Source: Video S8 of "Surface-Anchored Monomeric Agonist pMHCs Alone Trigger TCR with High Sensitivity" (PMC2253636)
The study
The authors build artificial antigen-presenting surfaces from glass-supported fluid lipid bilayers or plastic carrying chosen proteins, place mouse T cells on them, and test what is needed for a peptide-MHC ligand (pMHC) to trigger the TCR.

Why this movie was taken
It is one condition of a test of the role of adhesion. Primed CD4+ T cells from AD10 TCR transgenic mice, loaded with the calcium dye fura-2, are added to a biotin-lipid bilayer carrying the agonist pMHC IEk-MCC (one per streptavidin) plus the adhesion protein ICAM-1 (two per streptavidin). A companion movie uses the same bilayer without ICAM-1. Pseudocolour shows intracellular calcium from the 340/380 nm excitation ratio; no colour key is given, but by usual convention blue is low and green to red is higher. The buffer contains Mn2+, which can quench fura-2; the authors regard cells with continuously high calcium as dead. One panel, 40x objective, 25 °C, one image every 5 s for about 10 min; no clock or scale bar.

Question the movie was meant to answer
Does calcium in T cells change on a bilayer carrying both agonist pMHC and ICAM-1, and if so, in which cells and when?

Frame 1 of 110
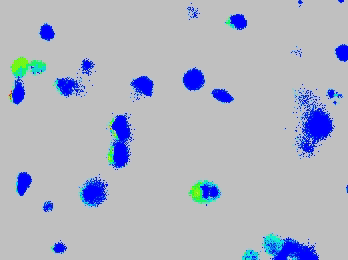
Most of these primed CD4+ T cells are at rest, with a low fura-2 ratio reporting low cytosolic calcium. Each carries AD10 TCRs that can bind the bilayer's IEk-MCC, and the integrin LFA-1, which binds ICAM-1 and could hold the membrane close enough for TCRs to engage. From other work, a triggered TCR signals through Lck, ZAP-70 and LAT to PLCγ1; the IP3 produced empties ER calcium stores, and Orai channels then let calcium in from outside. Calcium is therefore a fast, cell-by-cell readout of triggering. The experiment asks whether agonist plus adhesion ligand on a fluid membrane is enough to start it.

Several cells are round and compact, and others are elongated or angular; the diffuse ones are probably still settling, out of focus. A few already show a raised ratio: two touching cells, one cell with a mixed signal, and some in a clump. One frame cannot say whether these were triggered early or are dying cells leaking calcium; persistence will help decide. The thin high-ratio rims on several low-calcium cells all face the same way, so they more likely reflect movement or misalignment between the two excitation images than local calcium entry.

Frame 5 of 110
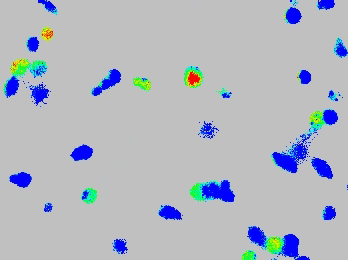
Some of the T cells are now switching on calcium signalling, each on its own schedule. The clearest is the round cell near the centre: it stays at rest for about 5 s, then its ratio climbs through intermediate levels to the highest on view within about 15 s, without moving. Its low start argues that it was not already dead. The cell above the touching pair rises within one 5 s interval and keeps climbing in place, and the lower-left cell rises more gradually as it becomes compact, probably while settling.

An in-place, whole-cell rise fits TCR triggering, with store release followed by Orai entry, though the ratio cannot separate these sources. Many low-calcium cells still change position between frames, so they are probably not firmly attached. Yet two cells at lower left hardly move and stay low, so stable contact does not guarantee an immediate response. The touching pair and the mixed-signal cell remain raised and ambiguous.

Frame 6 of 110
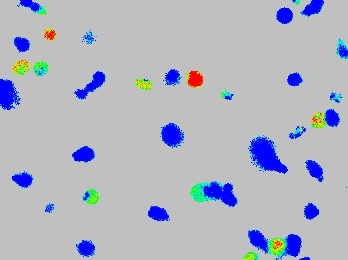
Calcium signalling is strengthening in the T cells that stay in place. In the central cell, the highest ratio spreads from the core to nearly the whole cell within 5 s, so the cytosolic rise is probably now close to cell-wide; the lower rim before may have been partly weak or out-of-focus edge signal. The cell above the touching pair, the lower-left cell and several raised cells on the right and at the bottom also climb. In the touching pair, both cells step up modestly, the partner from the low-intermediate ratio it has held since the first frame. Because neither was seen at rest, the movie has not caught the onset in this pair, and early triggering and leaky, dying cells both remain possible.

Most low-calcium cells that move shift the same way, some by a full cell diameter or more, so fluid is probably carrying unattached cells rather than each one crawling. The raised cells stay put, consistent with firm contact accompanying triggering. Still, the two stationary lower-left cells remain low, as do low cells touching raised neighbours, so the response is not simply passed between touching cells.

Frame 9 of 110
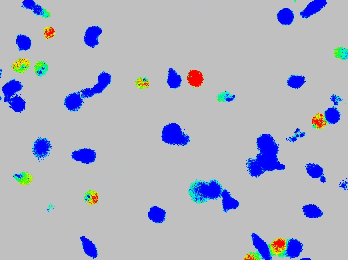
Another T cell has crossed the triggering threshold: of the two stationary lower-left cells, the one nearer the edge jumps from rest to an intermediate ratio within 5 s, then holds it. Its earlier contact without a signal now looks like a delay rather than a failure, perhaps the time needed for its TCRs to engage enough IEk-MCC and build PLCγ1 output. Its neighbour stays low. The cell at the right edge rises more slowly, over 10-15 s, while several already raised cells climb further in place and the central cell stays at the top of the scale.

Newly settling cells on the left come into focus with low calcium, so arrival alone does not raise it. Other low cells now shift little and change shape instead, including one at lower left that goes from round to spindle-shaped, so spreading or polarising can occur without a detectable calcium rise. The clump's raised cell declines, which argues against fixed high calcium from death, although an overlapping low-calcium cell could contribute.

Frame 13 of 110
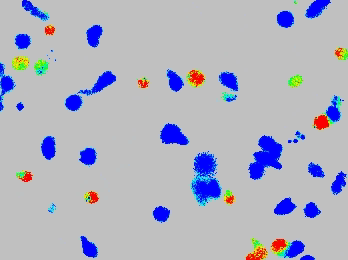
Three more T cells turn on, after resting at low calcium for different times. The spindle-shaped cell at the bottom jumps from rest to a high ratio within 5 s. The angular cell beside the lower central clump stays low for 10 s, then goes to intermediate and high over the next 10 s. The upper-right cell climbs more gradually over 15 s. This staggering suggests that each cell waits a variable time for TCR engagement to reach threshold, after which calcium rises quickly. The right-edge and lower-left-edge cells also reach high levels.

The angular cell loses its extensions and looks smaller as calcium rises. Probably it retracts and stops, as TCR signals make crawling T cells do in other work, although fura-2 dimming on calcium binding or Mn2+ quenching could also shrink its detected outline.

Newly settling cells again arrive with low calcium. The long-tailed cell on the left advances slightly while its tail thins, and the central-right cluster reshapes, both at low calcium, so motility continues without detectable triggering.

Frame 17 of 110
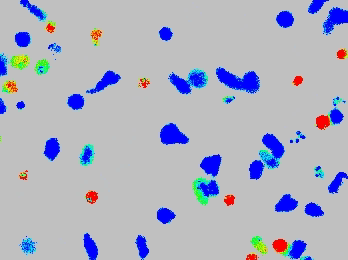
Calcium signalling now shows an off phase as well as new onsets. The round, strongly raised cell near the centre drops to intermediate within 5 s, then declines to near rest by 20 s without moving or changing outline. This reversal argues against death: the cell probably still clears calcium through SERCA and plasma-membrane pumps, as store release or Orai entry wanes. One bottom cell also falls, from high to intermediate.

Meanwhile, other T cells trigger. The left-edge cell jumps from rest to intermediate within 5 s and keeps climbing over the next 15 s, whereas the upper-left cell stays low for 15 s, then reaches a high ratio within 5 s and shrinks abruptly. The declining central cell kept its full outline even when high, so high calcium alone need not shrink the detected area; retraction remains likely, though dye loading may differ.

In both clumps, one member rises gradually while its neighbours stay low, again fitting cell-autonomous triggering. Newly settling cells still arrive at low calcium.

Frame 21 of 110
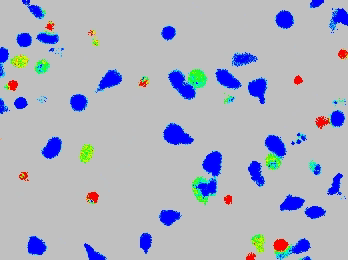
Triggered T cells now show that calcium signalling can restart. The central cell that had fallen near rest stays low for another 5 s, jumps to intermediate within the next 5 s, nears the high range and then eases slightly, all in place. This second rise rules out simple recovery or death, and probably reflects renewed IP3-driven store release, Orai entry or both as TCR signalling continues.

Two other cells climb. The stationary elongated cell at lower left rises steadily over 20 s. The raised member of the central-right clump draws in its extension and rounds up before its steepest rise, so here retraction does not simply follow high calcium.

The upper-left high-calcium cell breaks into two small patches without moving. Fura-2 dimming, perhaps from Mn2+ entry, explains this better than the retraction I favoured earlier. Newly settled cells remain low, and the upper-right touching pair separates, one cell extending a tail, without detectable triggering.

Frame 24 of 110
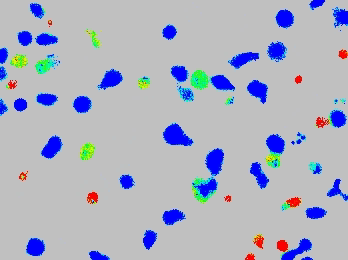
Another T cell triggers while those already signalling fluctuate rather than hold a plateau. The angular lower-right cell stays at rest for 10 s, then within 5 s its body reaches the highest ratio and its narrow rear an intermediate one, while its neighbour stays low. The rear may lag, or may simply be thin, dim cytoplasm read poorly. The cell's detected area shrinks at the same moment, from retraction, fura-2 dimming or both.

The round cell in the upper centre dips and recovers, the elongated lower-left cell peaks and eases, and a bottom cell climbs from intermediate to high over 15 s. These swings probably reflect changing balance between store release, Orai entry and pumping.

The two upper-left patches rejoin in place at a lower ratio, favouring a dim cell near the detection limit over true fragmentation. Three newly settling cells arrive low, and the branching right-hand cell reshapes without triggering.

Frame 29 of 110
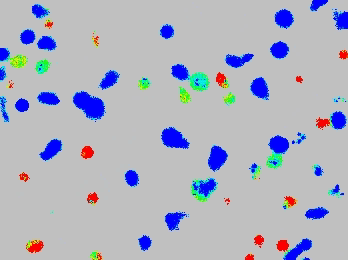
T cells are still triggering one by one. Both the round lower-left cell and the angular cell beside the fluctuating upper-centre cell stay at rest for 10 s, then reach a high ratio within the next 5 s. The angular cell had been touching its raised neighbour before this, yet the low cell on that neighbour's other side still does not respond, again favouring cell-autonomous triggering. The spindle-shaped cell on the right rises only to a patchy intermediate ratio. The long, low cell that had drifted to the bottom edge jumps to intermediate within 5 s and then climbs toward high, while the small tailed cell below the upper-centre pair climbs smoothly over about 20 s. Rise speed and size therefore vary, probably with TCR engagement and PLCγ1 output.

The elongated lower-left cell, which I said had peaked and eased, rebounds to high within 10 s and stays there. The round upper-centre cell declines modestly with its outline intact, whereas the newly raised angular and spindle cells shrink abruptly, from retraction, fura-2 dimming or both.

Another cell settles on the left at low calcium, and several low cells keep reshaping.

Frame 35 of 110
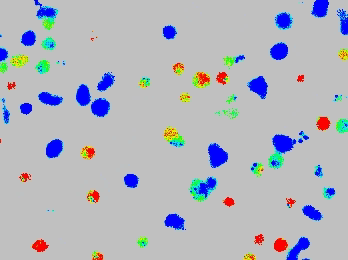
Calcium signalling spreads to more T cells, with at least six new onsets in 30 s. The large tapered central cell rests for 15 s, then within 5 s its broad end reaches the top of the scale while its narrow end is only low to intermediate. This difference persists for 10 s as the broad end eases. It could reflect a real gradient from local TCR engagement, or thickness and dye differences. The low cell touching the round upper-centre cell fires in the same 5 s, just after that neighbour rebounds to high. Because the central cell fires without touching either, coincidence remains likelier than contact transfer.

The bottom cell stops at intermediate, and the upper-left, upper-right and right-edge cells rise later, so response size still varies. The round lower-left cell that fired earlier holds the top of the scale, whereas the elongated lower-left cell that had rebounded begins to ease and a small upper-left cell falls to intermediate.

The upper-left cell that had fragmented nearly vanishes, supporting dye quenching or loss, whereas a small lower-centre cell regains area while staying high. The left pair separates without triggering.

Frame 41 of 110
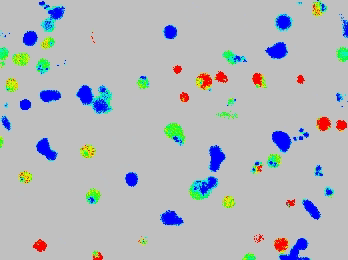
Calcium signalling now runs in both directions across the population. In the upper right, a large angular T cell draws out a tail while resting for about 20 s, then reaches the highest ratio within 5 s. A cell at the top edge had stepped from rest to intermediate 10 s earlier and keeps climbing slowly, while a low cell lying between the two does not respond. The right-edge cell instead climbs from low-intermediate to the top over about 20 s.

Other cells ease in place, including two at lower left, the small lower-centre cell and the tapered cell, whose narrow end stays lower throughout. The round upper-centre cell dips and rebounds again, so signalling probably continues with fluctuating store release, Orai entry and pumping.

As two left-hand cells and the lower-centre cell decline, their detected area grows back. Mn2+ quenching should not reverse so easily, so I now favour reversible fura-2 dimming on calcium binding for much of such shrinkage.

At left, a motile cell meets a round one, and about 10 s later their shared region shows a modest rise, from one cell or both. Contact could contribute or be coincidental. Another low cell nearby extends a lobe without triggering.

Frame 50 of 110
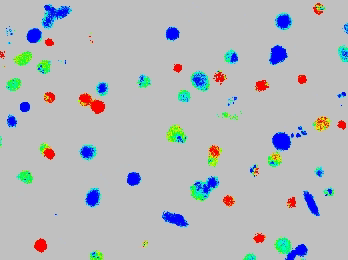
More T cells trigger while several earlier responders return almost to rest, so the population is cycling between calcium entry and clearance. In the left-hand cluster, the lower cell climbs to the top of the scale over about 20-25 s. The cell touching it stays low until then and follows over the next 25 s, but the third member stays low and separates. Contact could contribute, but an isolated cell nearby rounds up and then jumps within 5 s without touching anything, so it is not required.

The lobed cell I called unresponsive now triggers. Its lobe end rises first and stays higher than the other end for over 30 s, which could reflect local TCR engagement or uneven thickness and dye. The large lower-centre cell triggers in two steps: within 5 s it jumps from rest to intermediate and draws in its corner, falls most of the way back over the next 15 s, then climbs again to high over about 25 s, its upper end leading. The first pulse is probably a store release that TCR signalling did not at once sustain, with continued release and Orai entry carrying the second.

The round upper-centre cell, two lower-left cells and a bottom cell decline in place, probably as pumping outpaces waning store release and Orai entry. The upper-centre and lower-left cells' near-complete recovery argues against death.

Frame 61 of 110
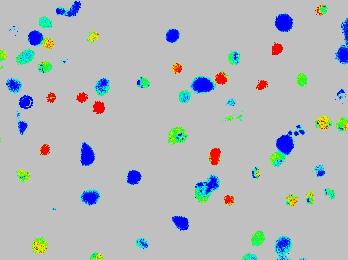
T cells that triggered earlier are now mostly clearing calcium, while a few resting cells still switch on. The angular upper-right cell jumps from rest to a high ratio within 5 s and goes on to the top of the scale. The lower-right spindle cell, low until now, also fires within 5 s after a further 35 s of rest, but peaks between intermediate and high and is already easing; both lose detected area. Meanwhile the lower-left round cell and several cells on the right and at the bottom ease to intermediate in place, some regaining area, again fitting reversible fura-2 dimming.

The round upper-centre cell makes one more brief rise, returns to rest, then elongates against its high-calcium neighbour without responding. Probably low calcium frees its cytoskeleton to move again.

In the large lower-centre cell, the lower end catches up with the upper until nearly the whole cell sits at the top of the scale. Calcium has therefore risen throughout it, but a remaining difference between the ends would be hidden where the display saturates, so the earlier lag could still be a local signal, uneven thickness and dye, or two abutting cells.

The nearly vanished upper-left cell reappears at an intermediate ratio, so my earlier reading of lasting dye quenching or loss was probably wrong.

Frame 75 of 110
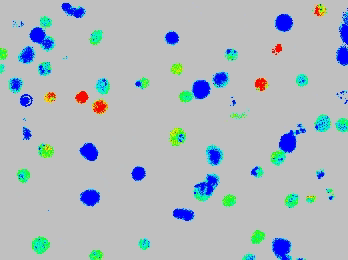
The responding T cells are now mostly clearing calcium, and I see no strong first-time trigger over these 70 s; the third cell of the left-hand cluster, low until now, rises only weakly and mainly at one end. The large lower-centre cell stays high for about 40 s, then falls almost to rest over the next 30 s, regaining area. The responder beside the round upper-centre cell declines too, as do several cells at left and right. Probably IP3 output and Orai entry are waning, so SERCA and plasma-membrane pumps prevail. The left cell of the touching pair, raised since the first frame and so a candidate for death, also falls nearly to rest, which argues that it was alive and signalling.

Two small cells can still restart. The lower-right one falls to rest within about 25 s, stays low for roughly 20 s, then climbs again as its detected area shrinks. The one below the round upper-centre cell also reaches rest, then fluctuates at intermediate levels, so TCR signalling probably continues intermittently.

A few cells remain high, including two neighbours at left, through sustained signalling or death. Other low cells bend, elongate or round up without responding, so even mobile cells meeting agonist and ICAM-1 need not trigger within this period.

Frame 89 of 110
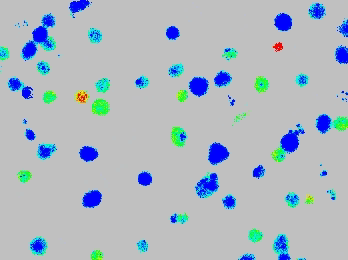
The T cell population is still clearing calcium, and its remaining responses are mostly weak or intermittent. Of the two high left-hand neighbours, one falls steadily to intermediate over 70 s, while the other does so by about 35 s and then returns to a high ratio near the end. This makes the death I had left open unlikely for both. The upper-right responder returns almost to rest, and the lower-centre cell reaches rest, regaining area and an angular shape, so pumping probably outpaces waning Orai entry. By contrast, one small upper-right cell never leaves the top of the scale, so it may be dying.

Two low cells do rise, but only to intermediate. The large bottom-right cell, probably an earlier responder that had recovered, jumps from rest within 5 s at about 30 s and is falling again by 60 s, so a cell back at rest can still be re-triggered abruptly. The elongated bottom-centre cell fluctuates, mainly at one end, unless two cells abut there. Their TCR signals are probably weak or brief. The small cell touching the large resting upper-centre cell also dips and recovers, while that neighbour stays low.

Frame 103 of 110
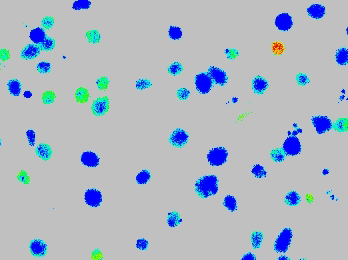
T cells continue to clear calcium overall, but some still fire brief pulses instead of returning smoothly to rest. The central cell falls almost to rest by about 25 s, rebounds to intermediate within 10 s, drops again in the next 10 s and makes a weaker third rise. Its low side stays in the same place throughout, so thickness or dye distribution could contribute to that pattern. Two upper cells each give a single short rise from low calcium. Weak, intermittent TCR signalling probably drives IP3 release or Orai entry that pumps quickly reverse.

Both raised left-hand neighbours decline, as do the small cell beside the large upper-centre cell and a right-hand responder, the latter mostly within about 25 s. The upper-right cell I thought might be dying finally eases slightly from the top of the scale in the last 10 s or so, which weakens that reading without excluding it. The large upper-centre cell meets another low cell, and neither responds; I see no strong first-time trigger.

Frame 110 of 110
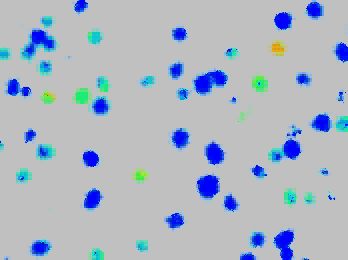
The T cells end the movie still signalling intermittently, and one that had never responded now triggers. The low cell left of centre, at rest since it settled almost 400 s ago, reaches intermediate within 5 s, dips, then climbs again and loses detected area, so a very long wait does not mean that a cell cannot respond. The lower-right cell also jumps within 5 s after a low spell of about 30 s, and the round upper-right responder, nearly at rest before, climbs gradually in place over 35 s. Probably they engage enough IEk-MCC for IP3 release and Orai entry to outpace pumping at intervals. The central cell makes one more brief, weak pulse, then rests, as do the large cell below it and a left-hand responder.

The small upper-right cell that had stayed at the top falls clearly below it over about 20-25 s, so the death I suspected now looks less likely.

Across the movie, many cells responded on agonist plus ICAM-1, at staggered times and often transiently, while touching low neighbours stayed silent. Whether ICAM-1 is required needs the companion movie.

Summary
Primed AD10 T cells meet IEk-MCC through their TCRs while LFA-1 can bind ICAM-1. From other work, TCR triggering activates PLCγ1, and IP3-driven store release plus Orai entry raises the cytosolic calcium that fura-2 reports. At 0 s most cells were at rest. By 20 s some had begun rising in place, and more followed one by one to about 285 s, often going from rest to a high ratio within 5-10 s. Others climbed gradually, in two steps or only to intermediate levels. The signal could reverse early: by 80 s one cell had fallen near rest, and by 100 s it had risen again. From about 245 s more responders declined, and from 300 s clearance prevailed, probably as pumping outpaced waning release and entry. Brief pulses continued to the end at 545 s, and one cell at rest since about 110 s first responded at about 515 s. By then many cells were at or near rest and others intermediate. New cells kept arriving at low calcium, and many low cells moved or changed shape without responding.

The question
Yes: calcium rises in many, but not all, T cells on agonist pMHC plus ICAM-1. Nearly all strong onsets fall between 5 and 285 s, with weak or late ones after, mostly in cells that stay in place, while some cells touching responders remain low. Of the 63 objects that could be followed for at least 200 s, about 35 rose from low to at least intermediate and about 20 never did. Frames 1, 13 and 29 show recruitment, frame 35 a burst of onsets, and frames 61 and 110 the later decline. Recovery in many responders, including cells raised from the first frame, argues that their high calcium was not death. The movie alone cannot show ICAM-1's role, since it has no ICAM-1-free or null-peptide comparison. In the companion without ICAM-1, only about 0.3% or less of the detected cell area exceeds a fairly high ratio, against about 27% here at 200 s, which fits a strong need for ICAM-1. Other companions show T cells holding on tilted bilayers with ICAM-1 but sliding without it, so adhesion is a plausible reason, though LFA-1 signalling could contribute. The unkeyed colours give no calcium concentrations, and many peaks saturate the display.

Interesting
1. Cells wait from seconds to nearly 400 s, then often rise within one or two frames. This may reflect a signalling threshold reached after variable contact or TCR engagement. In later work on similar bilayers with ICAM-1, LAT condensed abruptly about 23 s on average after a TCR bound its ligand, and activating the calcium-driven NFAT response took an estimated 45-75 such events [PMC9718779]. I am confident of the staggering, but not its cause. Imaging contact by interference reflection alongside calcium, at several pMHC densities, would separate contact time from signalling delay.

2. Many responders shrink in detected area at high calcium and regain it as calcium falls. Reversible fura-2 dimming, retraction or both could explain this; reversal makes lasting Mn2+ quenching less likely. Confidence is high for the pattern (median correlation of ratio with area about -0.8 in strong responders), moderate for dimming. A calcium-insensitive membrane dye and Mn2+-free buffer would test it.

3. Calcium falls across the population, yet some cells pulse again. Signalling may adapt while TCR engagement persists intermittently, or late contacts may be brief. I am fairly confident of the pulses, less of adaptation, since dye loss could contribute. Blocking pMHC with antibody late in the recording, or inhibiting Orai, would show what sustains them.

